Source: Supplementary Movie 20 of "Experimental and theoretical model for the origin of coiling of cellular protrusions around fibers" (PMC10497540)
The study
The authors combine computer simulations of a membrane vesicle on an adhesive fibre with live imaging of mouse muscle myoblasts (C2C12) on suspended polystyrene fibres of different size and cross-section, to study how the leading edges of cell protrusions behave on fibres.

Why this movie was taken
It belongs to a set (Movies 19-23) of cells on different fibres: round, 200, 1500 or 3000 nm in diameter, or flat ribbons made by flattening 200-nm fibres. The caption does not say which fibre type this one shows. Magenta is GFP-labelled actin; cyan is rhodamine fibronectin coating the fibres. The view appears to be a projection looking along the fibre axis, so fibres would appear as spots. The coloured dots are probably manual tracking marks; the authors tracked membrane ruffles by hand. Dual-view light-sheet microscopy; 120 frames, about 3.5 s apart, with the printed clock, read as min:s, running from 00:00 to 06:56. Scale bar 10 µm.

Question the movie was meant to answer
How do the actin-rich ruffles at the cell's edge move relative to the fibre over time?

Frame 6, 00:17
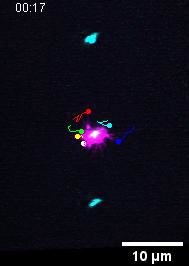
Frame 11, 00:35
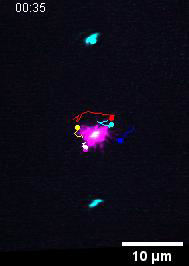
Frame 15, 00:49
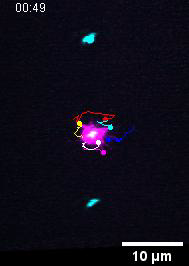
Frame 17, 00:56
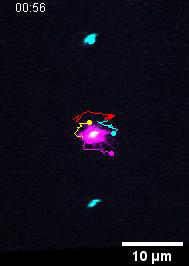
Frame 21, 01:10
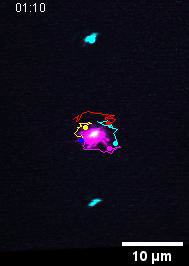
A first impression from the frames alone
Sweeps above and below the fibre mirror each other, running from the lower-left side to the upper-right side instead of circulating. Seen: long sweeps over the top are mostly clockwise (00:17-00:35, 02:37-03:19, 05:29-05:53). Sweeps beneath are mostly counter-clockwise (00:35-01:03, and the actin lobe at 05:36-06:14). Several new tracks start on the left or lower left (00:10-00:17, 01:10, 02:30). The early and 05:18 upper-left starts and the upper-flank tip that ran the other way at 05:57-06:07 are exceptions. Inference: the edge may behave as a source-to-sink flow over the two faces of the protrusion. That is a different mode from coiling, and averaging signed angles over the whole edge would cancel it to near zero. Causes could be uneven adhesion, a flat fibre with two faces, or medium flow.

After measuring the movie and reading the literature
Cell-edge ruffles leave one flank both ways
At one muscle-cell tip on a thin round fibre, 9 of the 10 actin folds that were tracked over a long arc started on the same flank and swept over the top or underneath towards the other flank, so clockwise and counter-clockwise motion largely cancelled.

Three tests that would settle this could not be run: fibre tilt from raw volumes, counting fold births in unmarked actin, and a fully mark-masked second movie.

At the tip of a C2C12 protrusion on a fibre, actin-rich folds move round the fibre, which the authors call coiling. The first reader saw folds above run clockwise and folds below counter-clockwise, so that both travel from the left flank to the right.

At this edge that is what the hand tracks show. Of 15 tracks, 10 turn by 50 degrees or more; 9 of these start on the left or lower left and leave by the nearer face, five over the top and four beneath. The tenth starts on the right and runs past the proposed sink. Three short tracks drift the wrong way. A fold born on the left must move right, so part of this is trivial; reflecting each track about its birth angle keeps that effect, and the data still exceed it (P = 0.002).

I then masked the marks and measured actin. The inner edge has the same sign change, 3.73 degrees per frame, positive in 12 of 12 time blocks, with no net rotation (-0.13 +/- 0.47). It is stronger in the last 50 frames, where at most two marks are present. The middle ring agrees less firmly and the outer ring is not significant. Streaks in the kymograph fan out from about 200 degrees.

The movie list says 200-nm round fibre, which removes the flat-ribbon cause. The second 200-nm movie looks similar with some rotation added, but its white and magenta marks were not masked and its value shifts with the centre. The 1500-nm movie is weaker and inconsistent between rings. The ribbon and 3000-nm movies are low, but are not clean end-on views.

My reading is repeated starts on one flank with lateral travel both ways. The motion is seen; what holds the site, whether a sink exists, and whether this differs from coiling are untested. A slanted view remains the main rival: fibre spots are elongated close to the flow direction, though sideways flow is reversed on the right. Chance is the other: random births reach the inner value in up to 20% of simulations and the middle value in up to 39%. One planted control was also weak.

The paper says both directions can occur together and shows these tracks, but in what I read does not relate direction to position. Two-way travel from an initiation point is known for circular dorsal ruffles. What is left as new is a fixed starting flank on a fibre, at one edge.

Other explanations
1. Oblique view: rearward flow along a slanted fibre projects as sideways drift (about 20%). For: fibre spots elongated at 30-32 degrees, near the sink at 17-28; vx is positive above and below. Against: pure translation needs equal vx on all sides, but it is -0.20 right and +0.24 left; in Movie 19 spots lie at 16 and the sink at 56-64. The 2D estimate is weak where edges run along the flow, so this is not excluded.

2. Chance births of a few persistent folds (about 15%). For: 0-20% of simulations reach the inner value and 0-39% the middle value. Against: 12 of 12 inner blocks; reflection P=0.002.

3. Hand-tracking choice. It can explain where tracks start, since births were not counted in unmarked actin. It does not explain the masked actin flow in frames 71-120. It remains open for Movie 19.

4. Wrong centre. Unlikely: sign pattern kept for +/-4 px.

5. Flat ribbon with two faces. Excluded by the movie list.

6. Medium flow (a few per cent). Untested; orientation relative to the chamber unknown.

7. Uniform coiling one way. Rejected for actin in Movie 20 (-0.13+/-0.47 deg/frame); the hand tracks keep a clockwise excess of 330 degrees.

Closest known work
PMC4289068 (opened), nearest: circular dorsal ruffles on disk-shaped fibroblasts split soon after initiation into two pulses going both lateral ways, and colliding pulses often annihilate, seen in circular kymographs. Left as new here: the two-way travel is round a fibre-wrapped protrusion edge and starts repeatedly from one flank, at one edge; annihilation was not seen here.

PMC10497540 (source, opened): same data, both rotation directions reported; no dependence on position.

PMC5736583 (opened): growth-cone filopodia rotate with one net handedness; here no net handedness in the actin.

PMC8960877 and PMC9982589 (abstracts only): filopodial twist and coiling; the same fibre assay with IRSp53. No such pattern in the abstracts.

PMC10739969 (opened): correction to acknowledgements only.

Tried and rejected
Uniform rotation of actin: near zero in Movie 20. Pure sideways translation: unequal vx, but not fully excluded. Centre error: pattern kept, with magenta marks left unmasked in that test. Flat fibre: caption excludes it. Source equals brightest side: does not match. Sharp sink on the right: not shown. Outer-ring flow: not significant (8 of 12 blocks positive). Movie 19 as a mark-free repeat: withdrawn, marks were not fully masked. First planted control, laid on time-reversed real motion, was weak at 6 and failed at 12 degrees/frame.

